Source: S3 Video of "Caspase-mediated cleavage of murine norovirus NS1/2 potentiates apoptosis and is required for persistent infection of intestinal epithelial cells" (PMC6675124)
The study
The authors work on murine norovirus (MNV) and its non-structural protein NS1/2, which carries two motifs that host caspases can cut. They compare virus strains, including one with these motifs mutated, in cultured cells and mice.

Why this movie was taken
It belongs to a live-imaging set comparing cultures given different MNV strains, mock infection or staurosporine. Here a monolayer of M2C-CD300lf cells (mouse colonic epithelial line transduced with the MNV receptor CD300lf) was infected with CR6Δcasp, strain CR6 with NS1/2 mutations D121G and D131G. The caption gives MOI 1; the methods say 0.5. Single panel: IncuCyte phase contrast (grey), 10x objective, with Annexin V Green (exposed phosphatidylserine, an apoptosis marker) and Cytotox Red (loss of membrane integrity). Images every 30 min; the printed clock runs from day 0, 0:00 to day 2, 16:00 (64 h). Whether zero is exactly the time of infection is not stated. Scale bar 300 µm; printed field 1.70 x 1.27 mm.

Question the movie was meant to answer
Do monolayer coverage, Annexin V signal and Cytotox signal change over time in cells infected with this strain, and if so when and how much?

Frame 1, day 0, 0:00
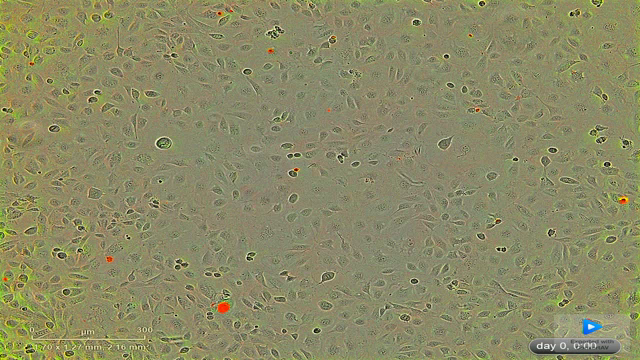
These colonic epithelial cells form an attached, nearly continuous sheet, and the transduced receptor CD300lf lets MNV bind and enter them. From other work, the viral RNA is translated into a polyprotein that includes NS1/2, and host caspases, the proteases that drive apoptosis, can cut NS1/2. In CR6Δcasp, D121G and D131G remove the aspartates those cuts require, so the movie probes how the sheet fares when virus replicates without that cleavage.

Living cells hold phosphatidylserine on the inner membrane leaflet. Apoptotic caspases typically disable flippases and activate scramblases, exposing the lipid to Annexin V; Cytotox enters only once the membrane is breached.

At clock zero the sheet looks healthy. Most cells are flat and well spread, polygonal to spindle-shaped, with thin margins that are hard to resolve, so small gaps could be missed. Scattered rounded cells, several in pairs, are probably dividing or newly divided, though some may be loosely attached or dying. Only about a dozen Cytotox-positive bodies stand out, likely baseline death from plating or handling. The diffuse Annexin V signal toward the field's edges does not follow individual cells, so it is probably background rather than apoptosis. Nothing yet shows which cells are infected.

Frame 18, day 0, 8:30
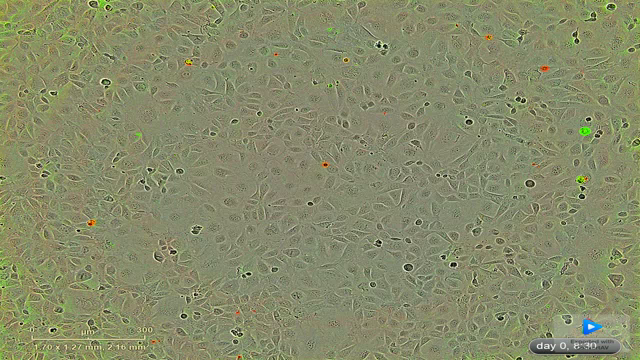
The sheet survives the first 8.5 h largely intact, losing only isolated cells. The epithelial cells stay flat and appear more tightly packed. Rounded pairs keep appearing at new positions, as expected if some are dividing, so proliferation is probably offsetting the losses.

Cytotox-positive bodies stay sparse or become fewer. The largest is gone by 0:30, so it was probably a loose dead cell. A few cells now bind Annexin V distinctly, and two differ in what follows. Near the left edge, a rounded cell has an Annexin V rim at 6:30 to 7:00 and is strongly Cytotox-positive at the same place by 7:30, so phosphatidylserine exposure came before membrane rupture by about half an hour to an hour, as in apoptosis ending in secondary necrosis. Near the right edge, another rounded cell binds Annexin V by 7:00 and still shows no Cytotox at 8:30.

In MNV-infected macrophages, caspases are active within 2 h and shape changes are clear by 12 h (PMC2753316), so infection may be progressing here without visible damage. These scattered deaths could equally be normal turnover. The edge-weighted Annexin V haze persists over healthy-looking cells, supporting background.

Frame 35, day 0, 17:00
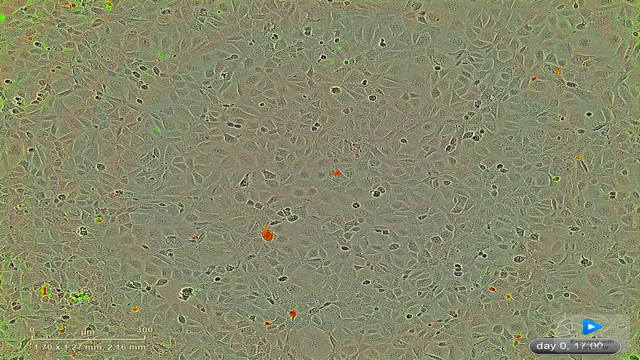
The sheet is still holding at 17 h, but death has edged up from isolated cells to a small, scattered minority. The epithelial cells remain spread and closely packed, and rounded pairs are common, so division probably still covers the losses. Labelled bodies rise only modestly, and some are old corpses: two Cytotox-positive bodies from 8:30 stay attached throughout, so the count partly reflects accumulation.

One death looks apoptotic. Near the lower left edge, cells break into a cluster of blebs by 15:30, with little label, and the cluster binds Annexin V by 17:00. Caspase-driven contraction of cortical actomyosin probably drives the blebbing. Beside it, a body is already strongly Cytotox-positive by 15:30; a large Cytotox-positive cell nearer the centre appears by 17:00. Their membranes may have ruptured without a long apoptotic phase, or that phase fell between the views.

Cells lacking cleavable NS1/2 sites in their virus can thus still die, but whether these were infected is unknown, and normal turnover could explain them.

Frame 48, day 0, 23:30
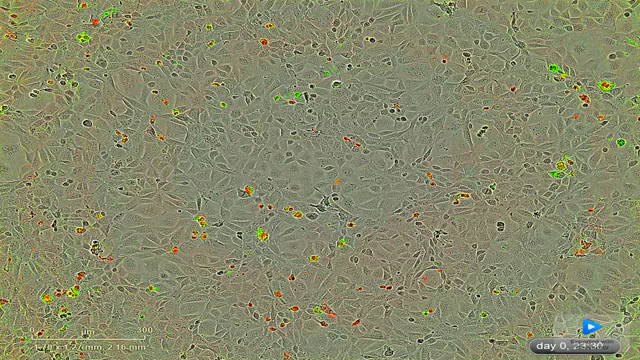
Death in the epithelial sheet is now accelerating: labelled bodies rise several-fold, with much of the gain after about 20:00, and appear throughout the field. Most cells remain attached and spread, so coverage largely holds. Constant turnover no longer fits well. Virus-driven killing is probable, perhaps including cells reached by a second replication round, but infection is not labelled.

The dying cells follow at least two sequences. Near the right edge, one cell has blebbed unlabelled by 21:30 and is Annexin V-positive by 23:30 with little Cytotox, an apoptotic order. Higher on that side, a large cell takes up Cytotox by 18:00 and gains a strong Annexin V rim by 20:00. Its membrane probably ruptured first, letting Annexin V reach inner-leaflet phosphatidylserine, so double label alone does not prove apoptosis. The large Cytotox-positive cell near the centre does likewise.

Blocking NS1/2 cleavage therefore does not prevent death in this culture, though the frames cannot show whether it delays or redirects it.

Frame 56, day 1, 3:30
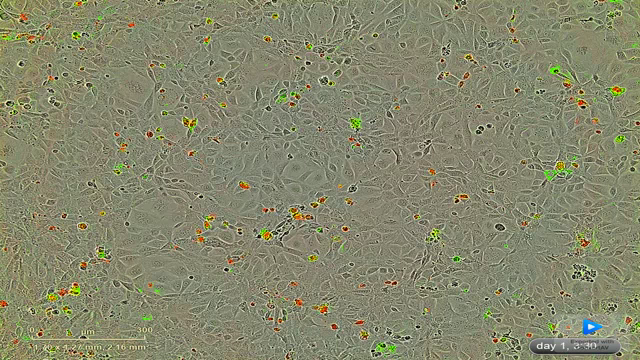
Apoptotic-order deaths continue across the sheet, and the time from blebbing to phosphatidylserine exposure can now be bracketed. Right of centre, a blebbed, unlabelled cell at 23:30 already binds Annexin V by 0:00; another, just above centre, has blebbed by 1:30, stays unlabelled to 2:30, shows faint label at 3:00 and is strongly positive by 3:30. At lower right, a large flat cell contracts by 3:00 and becomes an unlabelled bleb cluster by 3:30. This fits caspase-driven contraction, followed within roughly 0.5 to 1.5 h by lipid scrambling. The blebbed right-edge cell keeps Annexin V with little Cytotox, so its membrane probably still holds.

Cells that take up Cytotox early can contract first too: in the upper left, two adjoining cells contract unlabelled by 0:00, are Cytotox-positive by 0:30 and gain an Annexin V rim by 1:00.

Labelled bodies rise by only about a fifth, and roughly a third of those present at 23:30 no longer show label in place, so standing counts understate cumulative death. Coverage holds. One rounded cell on the right stays rounded and unlabelled for 4 h, longer than typical mitosis, so my earlier use of rounded pairs as evidence of division was too generous.

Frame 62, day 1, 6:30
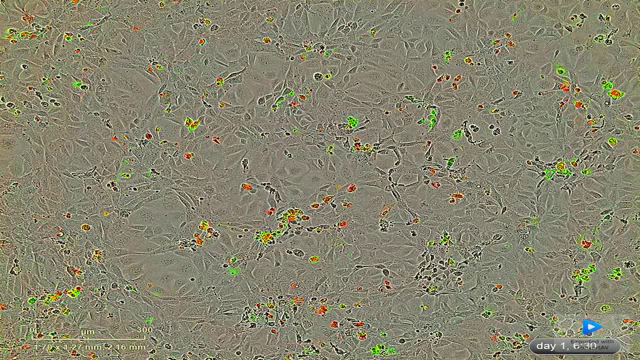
Death in the epithelial sheet is becoming focal, with neighbouring cells now collapsing in groups. From about 5:00, cells right of centre, and in patches at lower centre and lower right, shrink into dark beads and thin branching strands, probably as actomyosin contracts while a few adhesions still hold. Most of these cells carry no label yet, so the markers lag behind the change in shape. Local virus spread could produce such clusters, as could signals from dying neighbours. Flat cells still fill the field and reach right up to the contracted bodies, so no bare substrate is resolved.

The lower-right bleb cluster, unlabelled at 4:30, gains Annexin V with some Cytotox overlap by 5:00, 1.5 h after it formed. A neighbour that has blebbed by 4:00 binds Annexin V clearly by 5:30. Another cell, in the upper right, has blebbed by 4:30, shows first Annexin V at 5:00 and is strongly positive by 5:30. Blebbing thus precedes lipid exposure by about 1.5 h or less in all three, an order that still favours apoptosis despite the mutated NS1/2 sites.

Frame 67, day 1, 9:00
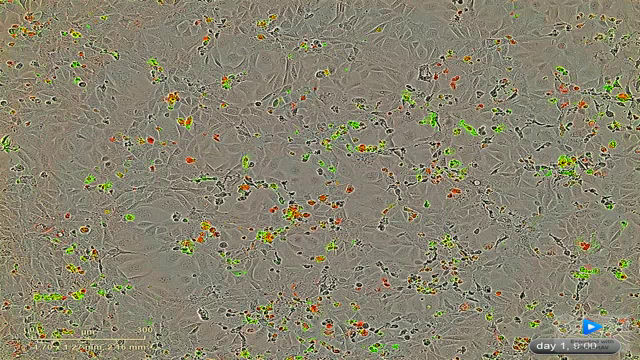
The epithelial sheet is now losing cells faster than in any earlier interval, and the collapse is spreading beyond the first patches. Between the older foci on the right, cells still flat at 6:30 shrink into a chain of dark, unlabelled bodies, mostly between 8:00 and 9:00. Neighbours collapsing so close together fits local virus spread or similar infection timing, though death signals passing between cells could do the same. Thin, spread cells with visible nuclei occupy the spaces between the contracted bodies, so cells are being lost without bare substrate being exposed that I can resolve.

The markers are catching up with the shape changes. Right of centre, a contracted, unlabelled strand binds Annexin V by 7:30 and strongly by 8:00, with little Cytotox: contraction, then lipid exposure, with the membrane probably still intact. The lower-right-of-centre cluster, mostly unlabelled at 6:30, now carries mixed Annexin V and Cytotox, consistent with apoptotic cells progressing to secondary necrosis. A bleb cluster formed by 8:00 in the upper right remains largely unlabelled at 9:00, so label still undercounts dying cells.

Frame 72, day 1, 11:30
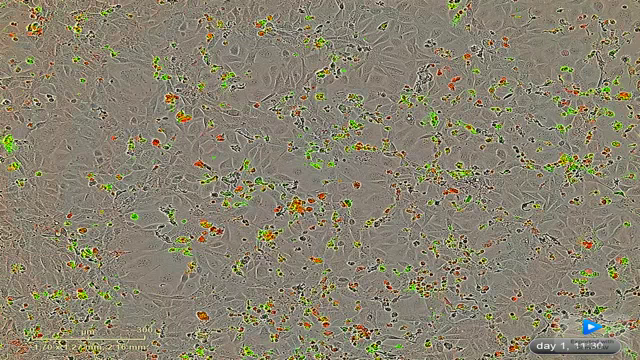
Death keeps spreading through the epithelial sheet, and new foci are joining the older ones. Just above centre, cells bleb and shrink into dark bodies between about 10:00 and 11:30, while standing Annexin V and Cytotox label rises across the field by about a third. Flat cells still fill the space between foci, especially to the left, so the sheet is losing cells but not yet opening visible gaps.

Individual cells differ in how long their membranes hold. Left of lower centre, a cell rounds up by 9:30, blebs by 10:00 and stays almost unlabelled until mixed Annexin V and Cytotox appear by 11:30. A nearby contracted cell is blebbed at 9:30 yet strongly Cytotox-positive by 10:30, with only a little Annexin V. Its Annexin V-only phase was either missing or under 30 min. This blurs my two sequences: some apparently rupture-first cells may have passed quickly through apoptosis, while blebbing alone cannot exclude lytic death. Below centre-left, contracted strands gain mainly Annexin V by 11:00, still fitting apoptosis.

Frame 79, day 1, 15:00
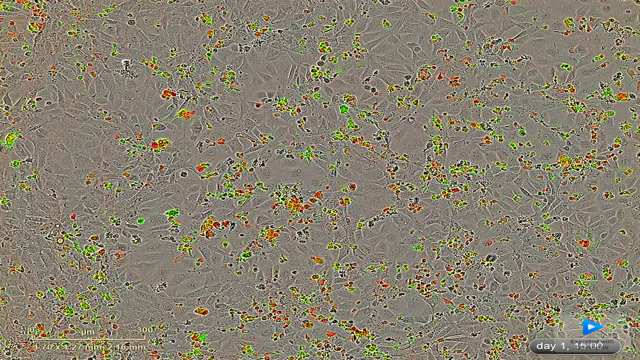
Death continues through the epithelial sheet, mainly by older foci filling in and enlarging, and the balance of the markers is shifting. Cytotox-positive bodies rise by about 40% while Annexin V area hardly changes and its Cytotox-free share begins to fall, as expected when apoptotic corpses that exposed phosphatidylserine earlier now lose membrane integrity. About a quarter to a third of labelled bodies also lose their label or leave their place over these 3.5 h, so the count still understates deaths. Flat, thin cells with visible nuclei persist right beside dying ones, so they may be uninfected, at an earlier stage of infection, or less sensitive.

Membrane integrity after contraction varies widely. Left of lower centre, a contracted, unlabelled strand gains Annexin V by 12:30 and is still mainly Annexin V-positive at 15:00, so its membrane probably holds for at least 2.5 h, as in apoptosis. Nearby, beside an older Cytotox-positive group, a cell contracted at 14:00 carries mixed Annexin V and Cytotox by 14:30. In the upper left, another cell has blebbed unlabelled by 13:00 and is mixed by 14:00. Fast secondary necrosis or a lytic route could explain both. A fresh, unlabelled bleb cluster in the upper left at 15:00 shows that cells are still entering death.

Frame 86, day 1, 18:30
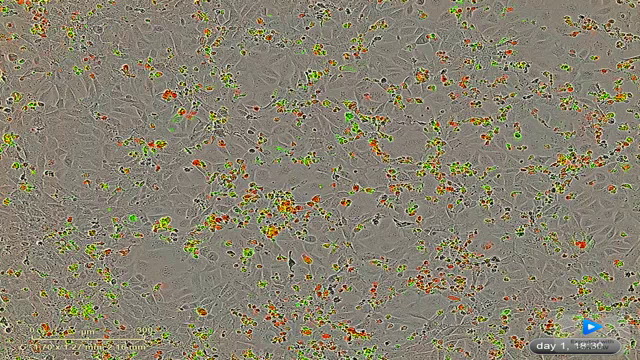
Death in the epithelial sheet continues at a steady pace, and the older foci are maturing: more of their bodies now carry Cytotox, especially lower right of centre, as expected when apoptotic corpses that nothing clears lose membrane integrity. Annexin V no longer rises. Broad, flat cells with visible nuclei still fill the space between foci.

The fresh bleb cluster in the upper left stays essentially unlabelled until about 17:30, then turns mainly Cytotox-positive by 18:00 with little distinct Annexin V. Blebbing for at least 2.5 h before rupture, without a clear lipid-exposure phase, fits either a brief apoptotic phase between images or a lytic ending. A nearby Annexin V-positive group left of lower centre becomes mixed by 15:30 to 16:00.

A rounded cell there stays Annexin V-positive with little Cytotox for the full 3.5 h, but it carried both labels at 8:30 to 9:00 and only Annexin V from 9:30. Its membrane had therefore probably been breached already, and the Cytotox signal was lost, perhaps as its DNA was degraded or released. In the parallel staurosporine-treated culture, Cytotox also fades from corpses that keep Annexin V. Annexin V alone thus marks either an early apoptotic cell or an old corpse, and only a cell's history tells which.

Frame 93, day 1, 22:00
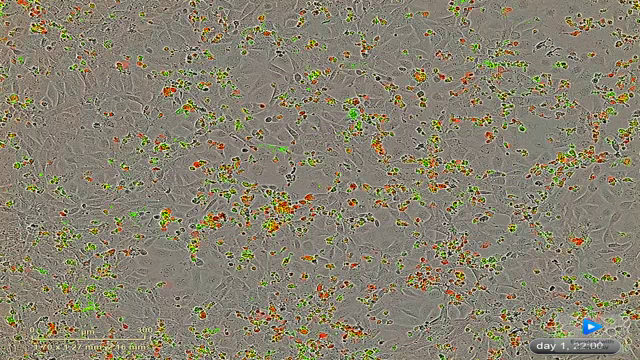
The epithelial sheet keeps losing cells, and flat cells between the older foci are still being recruited into death. Cytotox-positive bodies rise by about a tenth while Annexin V stays level, because new deaths are added to a field already crowded with corpses, some of which fade or detach. Many broad cells remain and the spaces between foci still hold spread cells rather than bare substrate.

Contraction still precedes label in new deaths. Just left of centre, a cell collapses into blebs between about 20:00 and 21:00 and stays unlabelled to 22:00. A dark, contracted cell below it, almost unlabelled at 18:30, binds Annexin V by about 20:00. In the upper right, freshly contracted strands remain largely unlabelled beside a group newly positive for Annexin V. This order still favours apoptosis despite the mutated NS1/2 sites.

One elongated profile left of centre is an exception: its Annexin V signal extends by 20:00 and persists without obvious contraction or Cytotox. It may be a spread cell exposing phosphatidylserine, or membrane left attached by a dead one.

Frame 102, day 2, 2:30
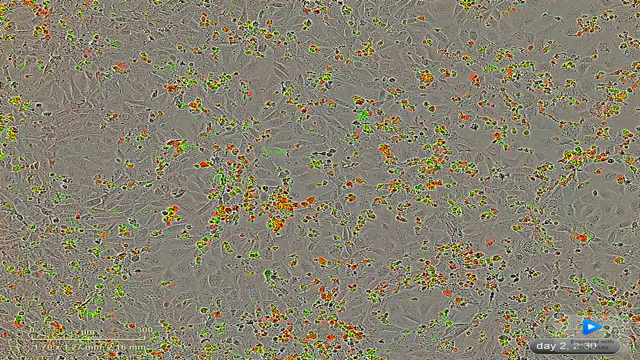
Cells in the epithelial sheet are still entering death, but standing label stays roughly level. About a third of the labelled bodies present at 22:00 no longer show label in place, and about a third are new or have moved in, so new corpses are being offset by fading and detachment. Left of centre, a loose group fills in and joins the older mixed-label focus below it, with strong Annexin V appearing there by 2:00. This fits neighbours dying through local virus spread or shared infection timing.

Contraction can be quick: close to centre, neighbouring cells collapse into dark, largely unlabelled bodies between 2:00 and 2:30. Below them, a group gains clear Annexin V with little Cytotox between 1:00 and 2:00, again favouring apoptosis.

The elongated Annexin V profile left of centre fades and becomes diffuse without contraction or Cytotox, which makes adherent membrane residue more likely than a dying spread cell.

Flat cells with visible nuclei persist between foci. They may be spreading into vacated space, which would explain how so many cells can die without the sheet visibly opening.

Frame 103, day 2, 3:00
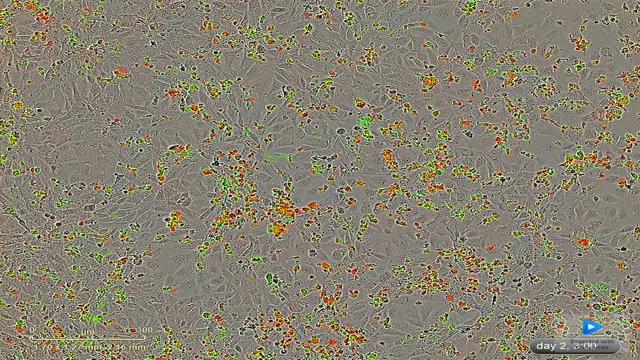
The epithelial sheet changes little over these 30 min, but dying cells are still contracting faster than the markers report them. Just above the large mixed-label focus left of centre, a blebbed, unlabelled cell condenses into a compact dark body with short projections and still carries no distinct Annexin V or Cytotox. Farther up and to the left, a ragged dark cell compacts in the same unlabelled way. Actomyosin contraction probably drives this step, with the membranes apparently intact and too little phosphatidylserine exposed to detect.

Standing label stays about level, and most older corpses remain in place, so over this interval slow clearance alone could keep the count flat. Flat cells with visible nuclei still lie between the foci. The faint elongated Annexin V profile persists without contraction or Cytotox, still fitting adherent membrane residue.

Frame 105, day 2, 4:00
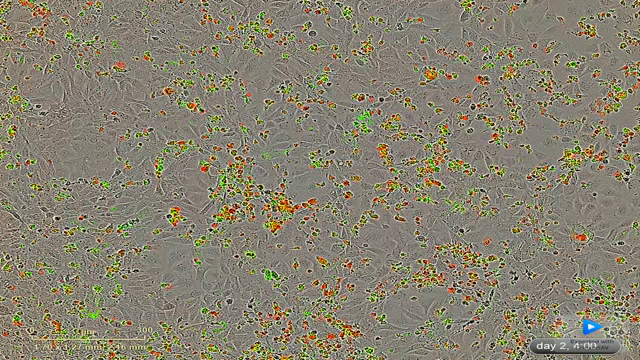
The markers are catching up with earlier contraction in the epithelial sheet. Close to centre, a string of contracted beads that were largely unlabelled at 3:00 gains Annexin V by 3:30 and carries mixed Annexin V and Cytotox by 4:00. Lipid exposure probably precedes rupture in these cells, but only briefly, which fits apoptosis passing quickly into secondary necrosis.

Below and left of centre, a contracted body beside an older Annexin V-positive one brightens for Annexin V from faint at 3:00 to strong at 4:00, with no distinct Cytotox. Its membrane therefore probably still holds, so neighbouring deaths differ in how quickly rupture follows lipid exposure.

Below centre, a rounded, unlabelled cell changes shape by 3:30 and is no longer recognisable at 4:00. It may have detached, divided or spread again, so rounding alone does not establish death. Most older foci and the flat cells between them persist, and standing label rises only slightly, if at all.

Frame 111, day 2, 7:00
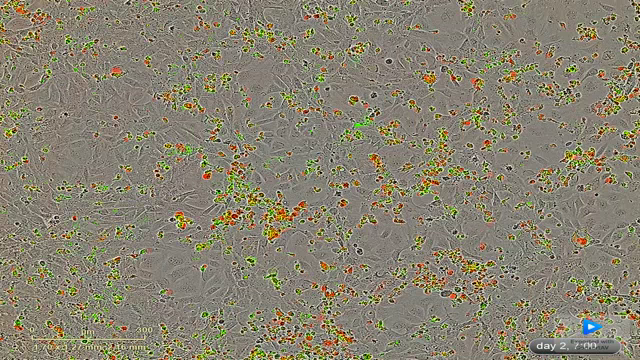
Some surviving epithelial cells are probably still dividing while others keep dying. Below centre, two large, unlabelled cells round up among flat neighbours by 5:00. One is no longer recognisable by 6:00 and leaves no labelled corpse, as expected if it divided and respread, although detachment would look similar. The other is lobed by 5:30 and stays as dark, unlabelled bodies to 7:00, so it could be daughters slow to spread or an early blebbing death.

Close to centre, three cells darken and contract by 5:30, but most are no longer distinct at 6:00 and leave no clearly labelled corpse. Contraction without blebbing can therefore be transient, or the cells detached. Lower right of centre, a body that has been strongly Cytotox-positive since about day 1, 23:30 still shows little Annexin V through 7:00. Not every ruptured cell therefore gains a clear Annexin V rim, and a lytic ending remains possible.

Total label does not rise noticeably: several Annexin V-rich patches fade or shrink, so clearance probably keeps pace with new death.

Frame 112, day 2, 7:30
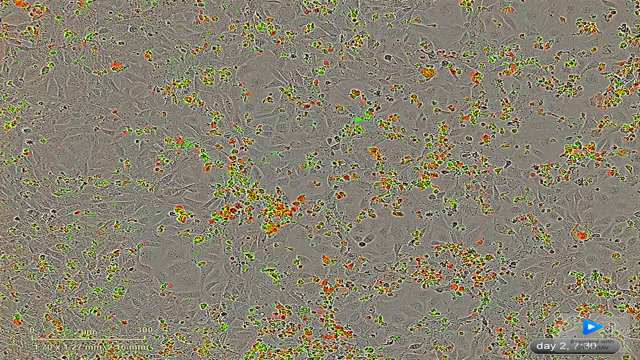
Some cells in the sheet are probably still completing division, even this late. The lobed cell below centre that stayed as dark, unlabelled bodies to 7:00 now has two broad, flattening lobes fanning out from one compact dark body, with no Annexin V or Cytotox. Spreading needs working adhesions and actin-driven protrusion, so this favours daughters re-attaching over the blebbing death I left open. The dark body could be a third, slower daughter from an abnormal division, or a neighbour or fragment that is dying.

Just above centre, another unlabelled group of several smooth, pale lobes has become distinct since 7:00. It could be cells separating after division or an early death with large blebs; only later spreading or label would decide.

Elsewhere the foci barely change, and standing label stays about level. Ongoing division in survivors could help maintain coverage, though their infection status remains unknown.

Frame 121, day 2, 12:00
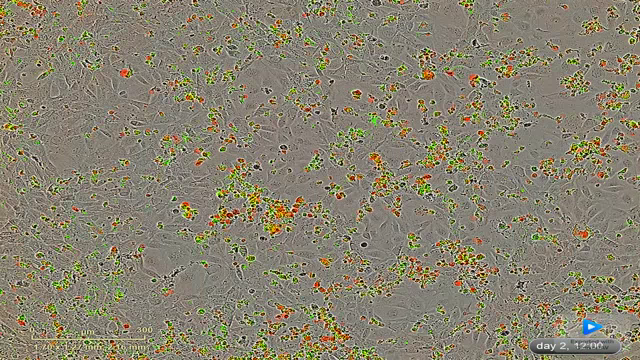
Division and death continue side by side in the epithelial sheet, leaving standing label about level. Below centre, the two broad lobes from 7:30 have merged into the flat sheet by about 9:00, strengthening the case that they were daughters re-attaching. Their compact dark companion stays round and unlabelled to 12:00, so a third daughter merely slow to spread is now unlikely; it could be a loose or arrested cell, or a body whose membrane still holds. Lower down, another large cell is rounded at 9:00 and gone by 10:00 without a labelled corpse, again fitting mitosis, although detachment remains possible.

The pale-lobed group just above centre breaks into small dark bodies by 8:00, and Annexin V-rich beads lie there by about 10:00, favouring early death with large blebs over division.

At lower left, cells have contracted by 10:30 into a dark, mostly unlabelled strand that persists to 12:00 beside a smooth patch. Speckled nuclei show inside that patch, so it is a very thin, broadly spread cell or cells rather than bare substrate: even next to a fresh death, the surface stays covered.

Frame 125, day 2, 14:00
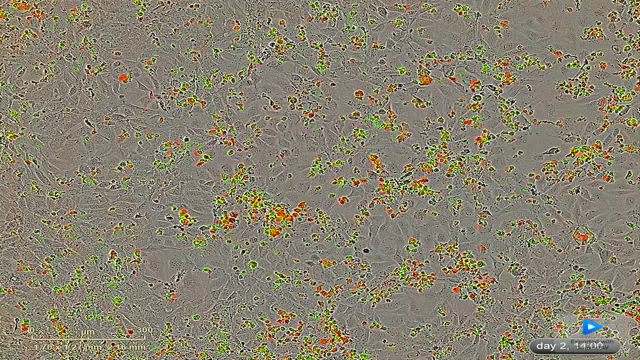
Contraction continues to run ahead of both markers, while standing label stays about level. At the left edge of the large mixed-label focus, cells shrink into a dark, unlabelled strand by 13:30. A rounded cell just below it breaks into a chain of small, dark bodies by 14:00. Near the right-hand focus, another unlabelled cell has contracted beside a smooth area by 14:00. Recruitment into death is therefore still going on at focus borders, as local virus spread could produce.

The dark strand at lower left remains mostly unlabelled for the full 2 h, so its membranes probably still hold, and the thinly spread cells beside it keep their nuclei and their place.

Below centre, an unlabelled rounded cell disappears by 13:00 without a labelled corpse, fitting mitosis or detachment. The compact dark companion persists unlabelled. The bright Annexin V patch just above centre dims by 14:00, consistent with fragments clearing.

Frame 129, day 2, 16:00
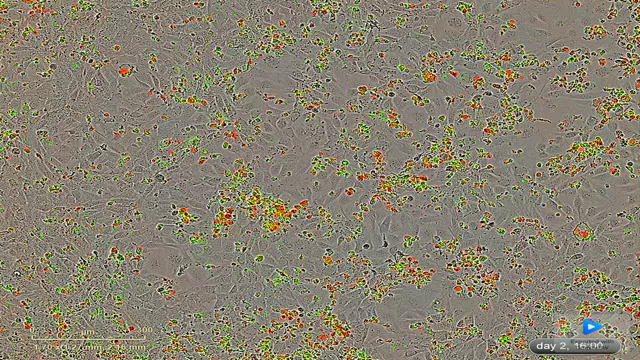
The epithelial sheet is still losing cells at 64 h, but flat cells with visible nuclei fill the space between the foci and standing label stays about level. Below centre, a flat area beside the compact dark companion gains a ragged, contracted body by 15:00. It is narrow and elongated by 16:00 and still unlabelled, so contraction probably took one imaging step while the membrane has held for about 1 h. Another unlabelled cell contracts nearby at a focus border. Just right of centre, dark strands give way to Annexin V-rich and mixed beads by about 15:00, again with label following contraction.

The companion has stayed unlabelled for about 9 h, which fits a quiescent or loose cell better than a dying one.

Over the whole movie, death is sparse until about 17 h, accelerates after 20 h, then spreads focally. Annexin V stops rising at about 38 h, whereas Cytotox climbs to about 48 h before levelling, as expected when apoptotic corpses rupture later. Uncleavable NS1/2 thus does not prevent apoptosis-like death here. In the parallel culture given unmutated CR6, labelled bodies are more numerous from day 1, 3:30 and bare gaps open widely, which hints that cleavage speeds or deepens the loss; one field per strain cannot prove it.

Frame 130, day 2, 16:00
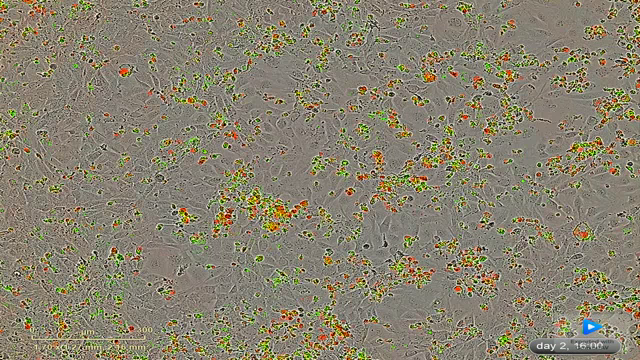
The epithelial sheet shows no biological change here: the clock still reads day 2, 16:00, and every corpse, contracted strand and flat cell stays in place, so this is the final time point held on screen. No time has passed for cells to die, divide or clear, so the stillness is not evidence that death has stopped.

The end state is therefore a mixed one. Flat cells with visible nuclei still lie between foci of Annexin V-positive, Cytotox-positive and double-labelled bodies, which fits apoptosis with secondary necrosis, though a lytic route for some cells remains open. My last statement that uncleavable NS1/2 does not prevent apoptosis-like death holds for the culture as a whole; because infection is unlabelled, the movie cannot show that the dying cells were the infected ones, or that the survivors escaped infection.

